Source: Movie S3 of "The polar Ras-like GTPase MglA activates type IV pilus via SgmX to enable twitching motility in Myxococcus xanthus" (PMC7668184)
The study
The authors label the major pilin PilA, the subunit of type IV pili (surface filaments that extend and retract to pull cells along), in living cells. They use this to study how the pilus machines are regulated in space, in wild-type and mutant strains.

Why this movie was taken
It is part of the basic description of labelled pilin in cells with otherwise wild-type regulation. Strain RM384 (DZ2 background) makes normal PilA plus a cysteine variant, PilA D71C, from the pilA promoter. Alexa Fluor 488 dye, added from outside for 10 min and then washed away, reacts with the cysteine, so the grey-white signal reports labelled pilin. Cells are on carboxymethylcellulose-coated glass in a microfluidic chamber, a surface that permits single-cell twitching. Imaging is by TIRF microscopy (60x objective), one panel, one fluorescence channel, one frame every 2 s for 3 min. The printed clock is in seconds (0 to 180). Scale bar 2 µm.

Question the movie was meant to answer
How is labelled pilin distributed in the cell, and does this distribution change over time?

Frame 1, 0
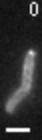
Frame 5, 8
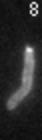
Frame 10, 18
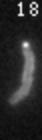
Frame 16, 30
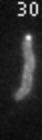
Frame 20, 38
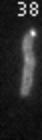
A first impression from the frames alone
The reversed cell retraces the track and bend it had on its way in, then turns off near the end of its known track. Frames: at 0 s the rod bends near its rear third. By 38 s the rear has been pulled in and nearly straightened. After the reversal the same pole hooks at 112-130 s back into the arm position it held at about 18 s. By about 164 s the cell's outline, bend site and both pole positions nearly overlay those at 0 s, by eye to within a few tenths of a micrometre. The bend stays fixed on the surface while the body slides through it, so it is not a fixed cell shape. The tip begins to turn at about 164 s, when it reaches the place the rear pole occupied at 0 s. Established knowledge: M. xanthus can follow deposited slime trails. Inference: pili at the new pole may attach preferentially to material the cell left behind, or a local adhesion site or texture in the carboxymethylcellulose may guide the body. The turn may mark the end of the trail, but the cell's path before 0 s is unknown. My notes treated these bends as local pulls and missed the retracing.

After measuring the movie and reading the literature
Reversing bacterium slides back along its own track
After switching direction, one soil bacterium slid back through the same bends on the surface that it came in by, to within about a tenth of a micrometre, but a second cell on the same kind of surface did not, and no trail was seen.

What is missing comes first. No trail was imaged, no mutant or wash test exists in these movies, and of two reversing cells on CMC glass only one, this one, went back over its bent track. The cause is therefore open, and the claim covers one event.

What is seen is firm. The cell moves up, draws in a bent rear arm by about 38 s, switches its pilin cluster to the other pole, pauses, and pushes that pole back out. Outline overlap with frame 1 is 0.45 in mid-movie and 0.84 at 156-160 s. On the vacated ground, the returning arm lies 0.04-0.07 µm from the inbound one between 126 and 162 s, after starting about 0.25 µm to the side. Straight extension would miss by 0.46-0.76 µm. A random heading from the bend would match within 0.07 µm in 4-8% of draws, so a single match is suggestive but not overwhelming.

The bends belong to the surface. The main one stays within about 80 nm between legs while it shifts by 1.5 µm along the body, and two others also stay put. In S2, the same strain, bends stay put as the cell slides out. A rigid helix turning like a screw is unlikely because the main bend fades while the body still covers it.

The repeat is mixed. S14, a SgmXmimB cell on agar, retraces a winding path: correlation 0.88, against at most 0.59 for shifted shapes, with a median separation of 0.16 µm. S11, a SgmX-sfGFP cell on CMC, does not: correlation is negative, and separation equals that of a straight line.

The ordinary reading is following of cell-laid material, with lateral adhesion holding the body. Own-trail following is already stated in PMC8651087, and trail and furrow following in PMC4881031. Texture in the coating would look the same. Fig 2G shows displacement on CMC to depend on PilA, so pili probably propel this cell, but that does not say what guides it.

The final turn falls near the first known pole position, yet a filament already lies along the new heading at 154-156 s, and the path before 0 s is unknown. A trail end is not shown.

All four main figures and Fig S1 were opened. Fig 1B stops at 114 s, and the passages read do not discuss paths. I rate this a real, measured, single new case of known behaviour, of modest interest.

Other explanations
1. Pre-existing CMC texture or adhesive sites guiding both legs: 25%. For: same fixed bends, fits S11 failing elsewhere. Against: nothing visible, but it would be unlabelled. Not excluded.
2. Pilus pull in a similar direction by chance, body following its tip: 20%. For: random headings match in 4-8% (0.07 µm) or 6-12% (0.10 µm) of draws; filaments at the pole; filament on the new heading before the final turn. Against: the same arm is matched along 1.8 µm, with convergence.
3. Helical or bent body screwing along its axis: 6%. For: can hold bends still in the lab. Against: the y 86 bend fades while covered.
4. Drift, repeated frames, rigid bent cell: 4%. Against: bends move through the body; smooth overlap curve.
TURN (my estimates): new pilus pull 55%, end of trail 25%, chance 20%; not separable, and the path before 0 s is unknown.

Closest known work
Nearest opened: PMC8651087: states that cells follow their own cellular slime trails. Same: own-trail following. Differs: non-reversing groups forming circles, plus simulation. 
PMC4881031 (opened): trail and furrow following, pili proposed to bind EPS in trails, isolated G-T+ cells confined to trails. Differs: gellan colonies.
PMC3721248 (opened): slime deposition by gliding cells; cites Burchard 1982 for trail following. 
PMC4731782 (opened): single-cell pilus motility in methylcellulose; EPS-pilus binding keeps cells 'on track'. No in/out path comparison in passages read.
PMC4014417 (opened): lateral elastic adhesion of gliding cells. PMC2230681 and PMC4880591, opened: models and review of trail following. PMC6992375 (opened): gliding by interference reflection, not paths. 
Burchard 1982 (PMC221450) unavailable; Ducret 2012 not opened.
Left as new: only the measured in/out path match of a single pilin-labelled reversing cell (1 event).

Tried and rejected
Centreline by iterated normals: unstable tips, replaced. First in/out pair script failed, too few vacated rows in S3. Lower-tip row curvature has a constant end effect, not used to date the turn. S11 as a repeat: rejected by the data. Straight-line null alone: too easy, so random-heading and shifted-shape nulls were added. 'Bend fixed on surface, so not a cell shape': a screwing helix was considered. 'Turn marks trail end': not shown. 'Retracing is frequent' in my first draft: withdrawn, N is 3.

